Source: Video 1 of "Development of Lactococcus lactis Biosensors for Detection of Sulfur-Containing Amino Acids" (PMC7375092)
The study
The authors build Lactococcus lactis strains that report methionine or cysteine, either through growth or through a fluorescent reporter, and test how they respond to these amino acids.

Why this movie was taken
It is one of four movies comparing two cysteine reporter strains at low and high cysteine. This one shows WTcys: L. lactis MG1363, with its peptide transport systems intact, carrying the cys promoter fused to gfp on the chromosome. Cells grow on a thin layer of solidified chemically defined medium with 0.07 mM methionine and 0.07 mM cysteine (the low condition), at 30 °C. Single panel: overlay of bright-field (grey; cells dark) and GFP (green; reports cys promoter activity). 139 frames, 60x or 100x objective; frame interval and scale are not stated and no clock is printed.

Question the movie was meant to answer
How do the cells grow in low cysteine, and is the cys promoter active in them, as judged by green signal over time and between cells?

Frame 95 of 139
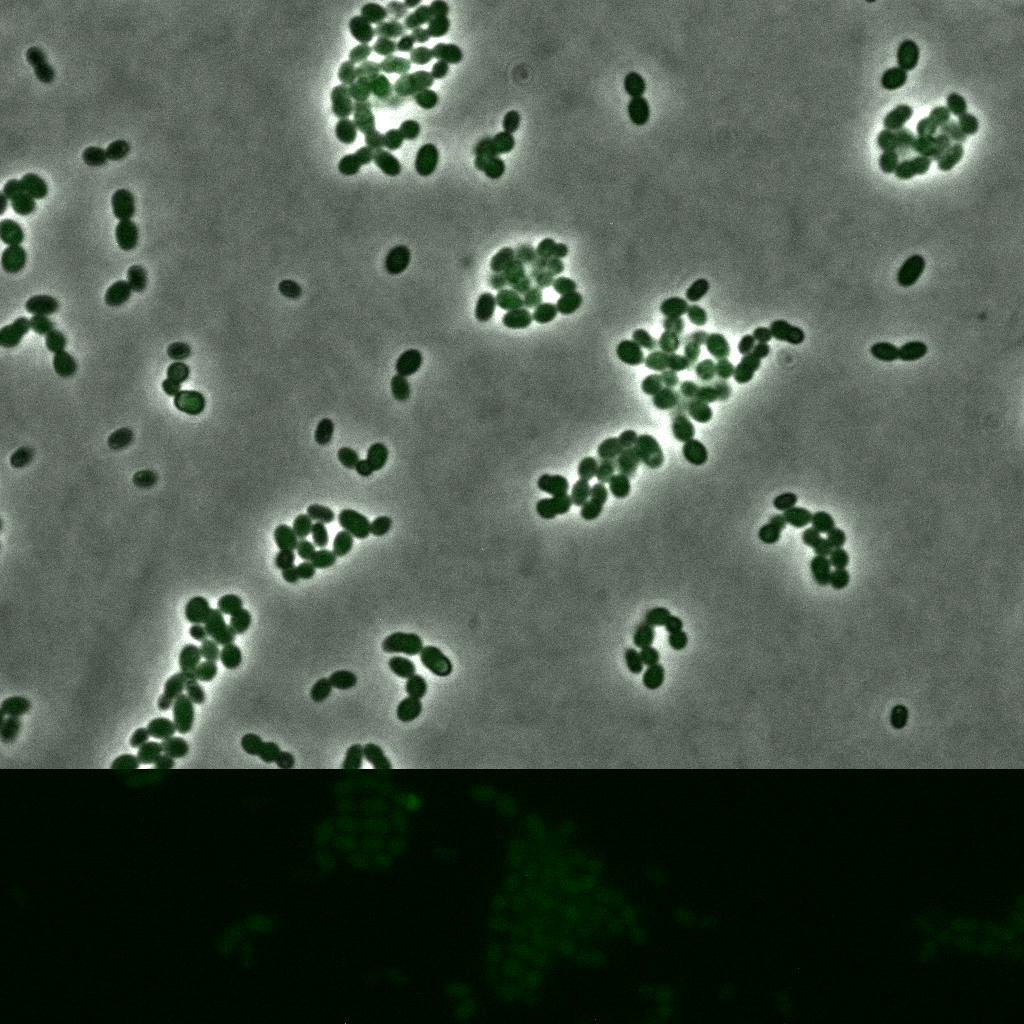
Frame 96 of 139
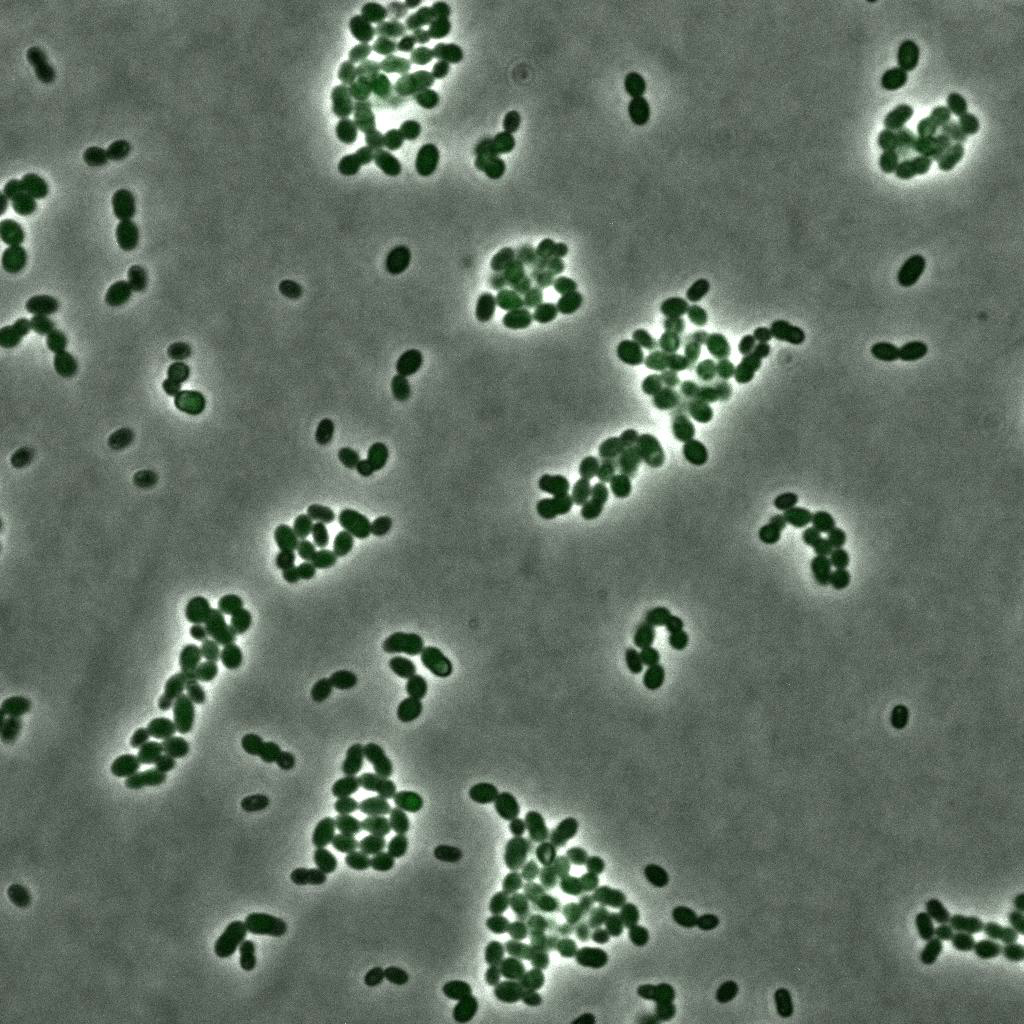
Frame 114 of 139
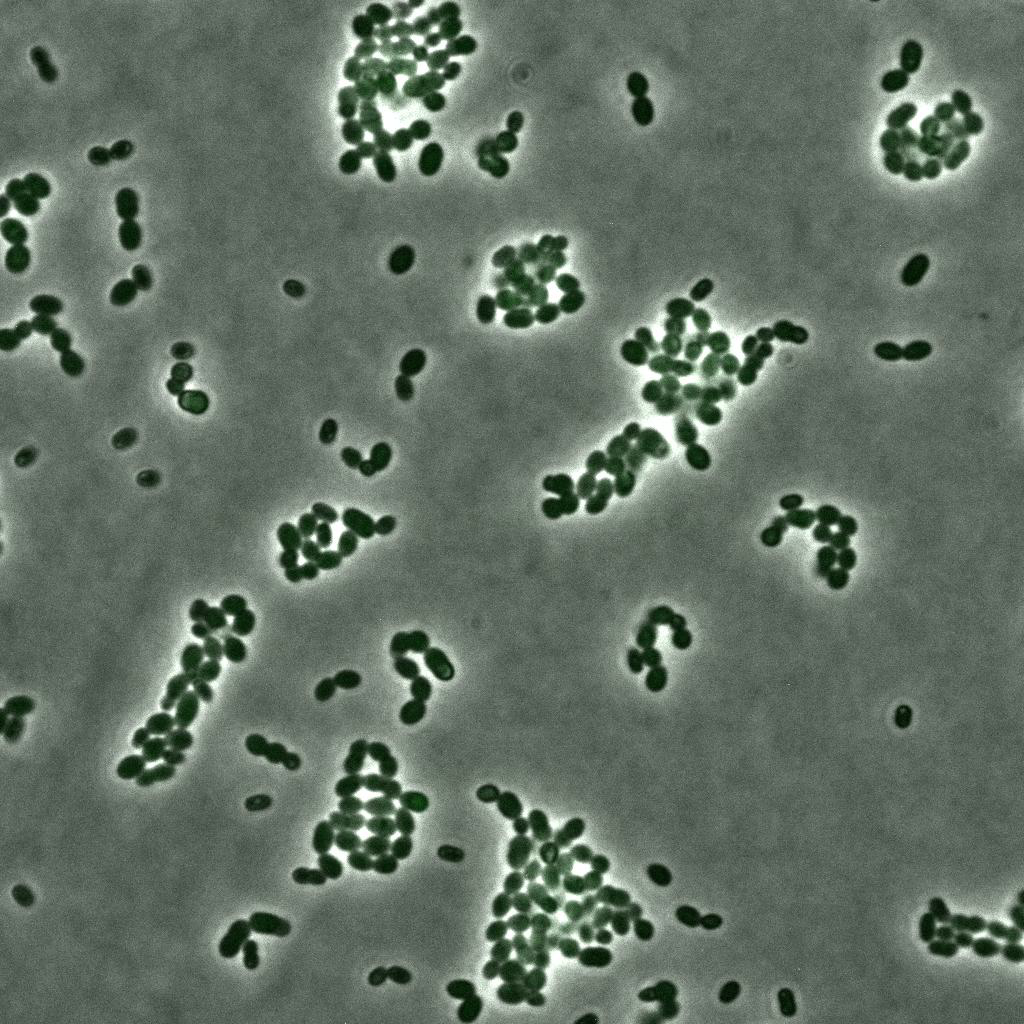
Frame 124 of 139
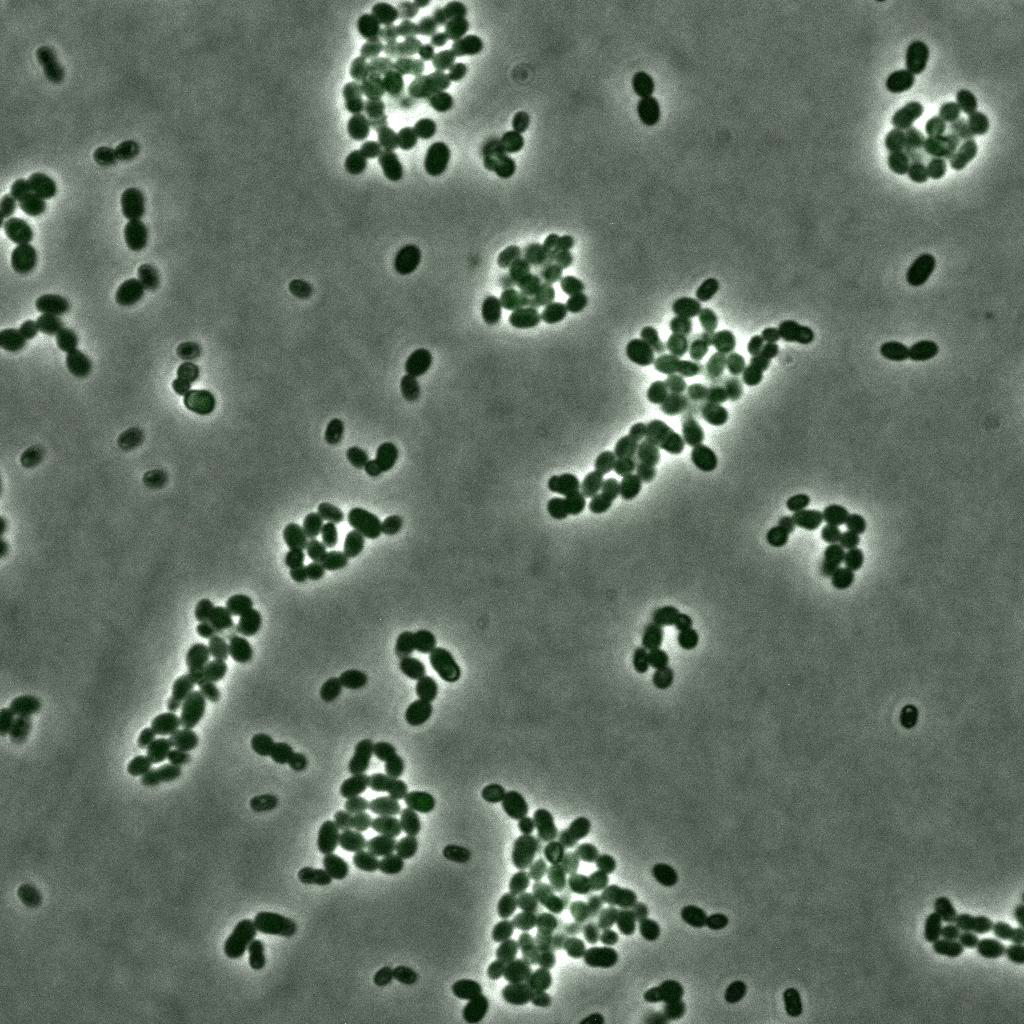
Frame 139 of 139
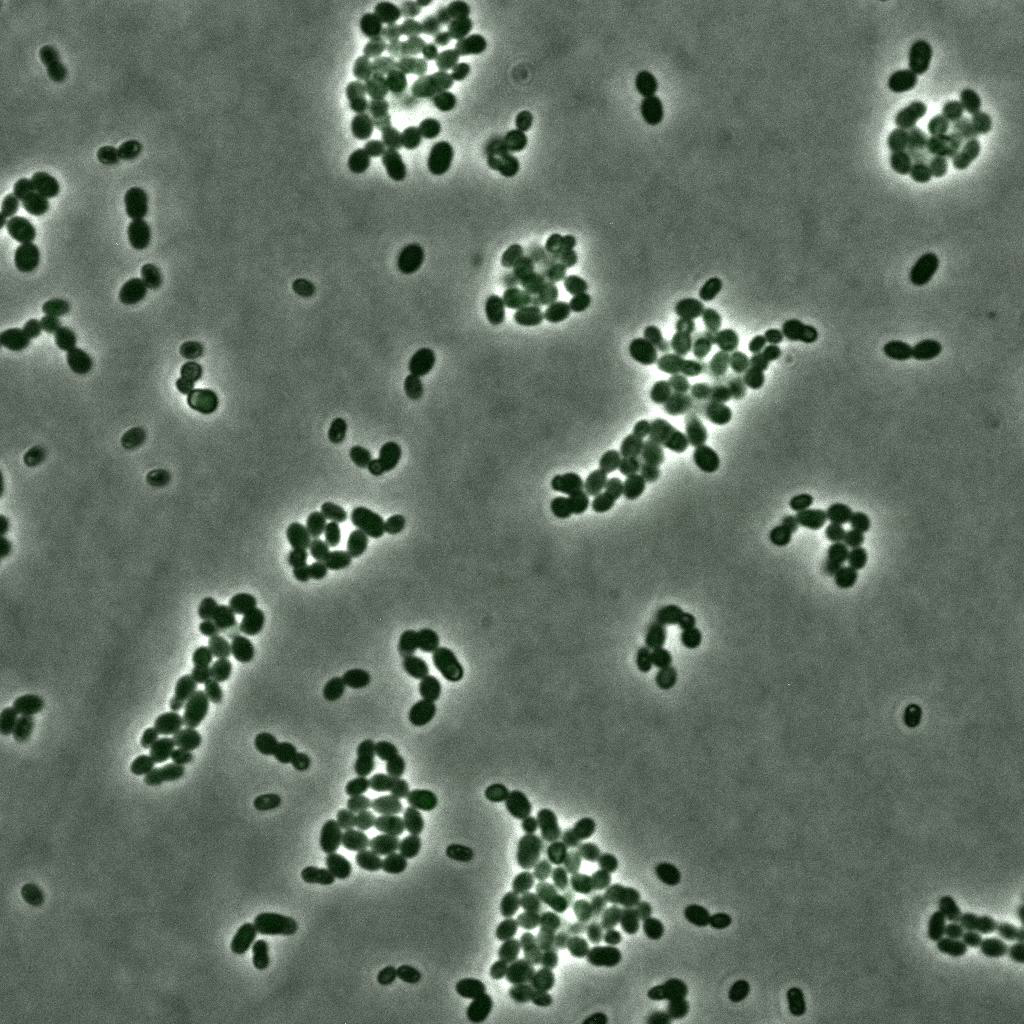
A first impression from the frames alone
Late envelope failures seem concentrated in end cells of chains. Most of the late failures recorded here involve terminal cells: the tip of the chain leaving the large lower colony (paler between frames 111 and 115), the lower end cell of the strip (smaller between frames 119 and 123), and end cells of the hook, the small group and the three-cell chain. Their attached partners stay dense. In lactococci the autolysin AcmA acts at septa and poles (established knowledge), so a terminal cell, with a free pole and possibly older wall, could be more vulnerable. Pole age or unequal inheritance could then influence death in starved chains. The caveat is strong: short chains contain many ends, interior failures are harder to see, and at least one earlier failure was the middle cell of a trio.

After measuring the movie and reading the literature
Dying cells: no clear concentration at chain ends
In microcolonies that have nearly stopped growing, single Lactococcus cells suddenly shrink or turn pale while attached cells stay intact, but only 4 of 14 such cells were clear chain ends, and the count is too small to show, or exclude, a modest excess at ends.

The decisive tests, blind scoring by eye, pole-age lineages and an acmA mutant, were not or could not be run, and the counts available do not bear out the claim that late failures concentrate at chain ends.

Once growth has almost stopped, single cells do fail suddenly. The tip of the chain leaving the large lower colony loses over a quarter of its area and pales at about frame 112 while the attached cell stays the same size. The strip's lower end and the hook's end do likewise at about 121 and 123, and a fourth singly attached cell at 129. Drift and brightness are steady. Two cited examples are not events in this window: the end of the three-cell chain was already small at frame 97, and the group by the top colony shows no step.

A search of the whole field gave 14 clear failures, of which only these four are plain ends. Over all attached cells, end-like cells failed 7 of 130 times and others 7 of 140; single-contact cells failed 4 of 64 against 10 of 206. None of 28 cells in pairs, all of them ends, and none of 16 isolated cells failed.

One check went against this reading. If pairs are set aside, all eight hand-list comparisons lean towards ends, with odds ratios of 1.40 to 4.12; the most extreme, 4 of 33 against 7 of 216, has p=0.043 without correction for eight tests. Automatic calls made without regard to position show no lean (odds ratios 0.97 to 1.12 in the same groups), but that caller recovers only 7 of the 14 and misses two of the four ends. With 14 events, power for a threefold effect is under one half. A modest excess in longer chains is therefore not excluded.

Sudden failure also occurs in Movies 3 and 4, mostly inside colonies or in mid-chain (1-2 of 11 and 0 of 4 at ends), but cells at risk were not counted there; Movie 2 moved too much to score.

My reading is sporadic failure with exposed tips over-noticed. That visibility bias is inferred. The source paper says nothing about lysis or chain position in the text searched, Figures 2 and 3 or the supplement text. AcmA-dependent autolysis of MG1363 and polar and septal binding by AcmA's wall-binding domain are published. Death, rupture, AcmA and pole age were not measured here.

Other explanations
1. A real end effect in chains and clusters of three or more (polar AcmA or old poles). For: four clear end failures with partners that did not fail; the lean in groups of at least 3 (best 4/33 vs 7/216, p=0.043, 1 of 8); AcmA's binding domain binds septum and poles when added from outside (PMC3738550). Against: 0/28 pair cells and 0/16 isolated cells; no lean in the blind calls; one of 8 tests below 0.05. About 15%.
2. Size effect: 6/60 cells over 380 px failed vs 8/210 smaller, p=0.09; within end-like cells 6/47 vs 1/83, p=0.009, chosen post hoc. Shrinkage of large, exposed cells is also easier to detect. About 15%; compatible with either reading.
3. Focus, drift or display artefact: shifts at most about 1 px per frame and steady brightness outside f94-95; changes are one-step and persistent. Under 3% for the four ends.
4. Cells rolling or dividing: possible for 28, 7 and 272. Removing them raises the odds ratio in groups of at least 3 in all four comparisons (for example 1.40 to 1.69, 2.84 to 4.12), so this uncertainty counts against my reading.

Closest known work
PMC5247546 (opened), nearest: states that AcmA is the major autolysin responsible for stationary-phase lysis of L. lactis and that an MG1363 acmA mutant loses autolysis. Same species and parent strain; culture-level, no chain position in the passages read. What would be new is only a dependence on chain position, which is not established here.
PMC3738550 (opened): AcmA LysM domains bind septum and poles when added from outside; AcmD aids separation and autolysis.
PMC3869158 (opened): E. coli after hypo-osmotic shock can leak GFP and stay phase-dark or become ghosts; different organism and trigger.
PMC8719527 (opened): single-cell energetics of stationary L. cremoris MG1363.
PMC546039 (abstract only): ageing and death in a symmetrically dividing organism.
Searches for end-of-chain death found no such report.

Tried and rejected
Tests the claim needs: (a) failures per cell at risk by position: run, no clear excess; (b) scoring blind to position: only a noisy automatic version, no excess; (c) exclusion of pairs: run, leans towards ends; (d) pole age from lineages: not reconstructed; (e) acmA mutant and membrane dye: not available.
Rejected: the 4-px contact graph, which gave interior cells one contact; area tracking alone, which makes merge and split errors; the first, oversplit segmentation. Green-minus-red signal fell in 185 but also in the intact partner of 210, and rose in 79, so GFP leakage could not be judged. Movie 2 gave 348 candidates from colony motion and was not scored.

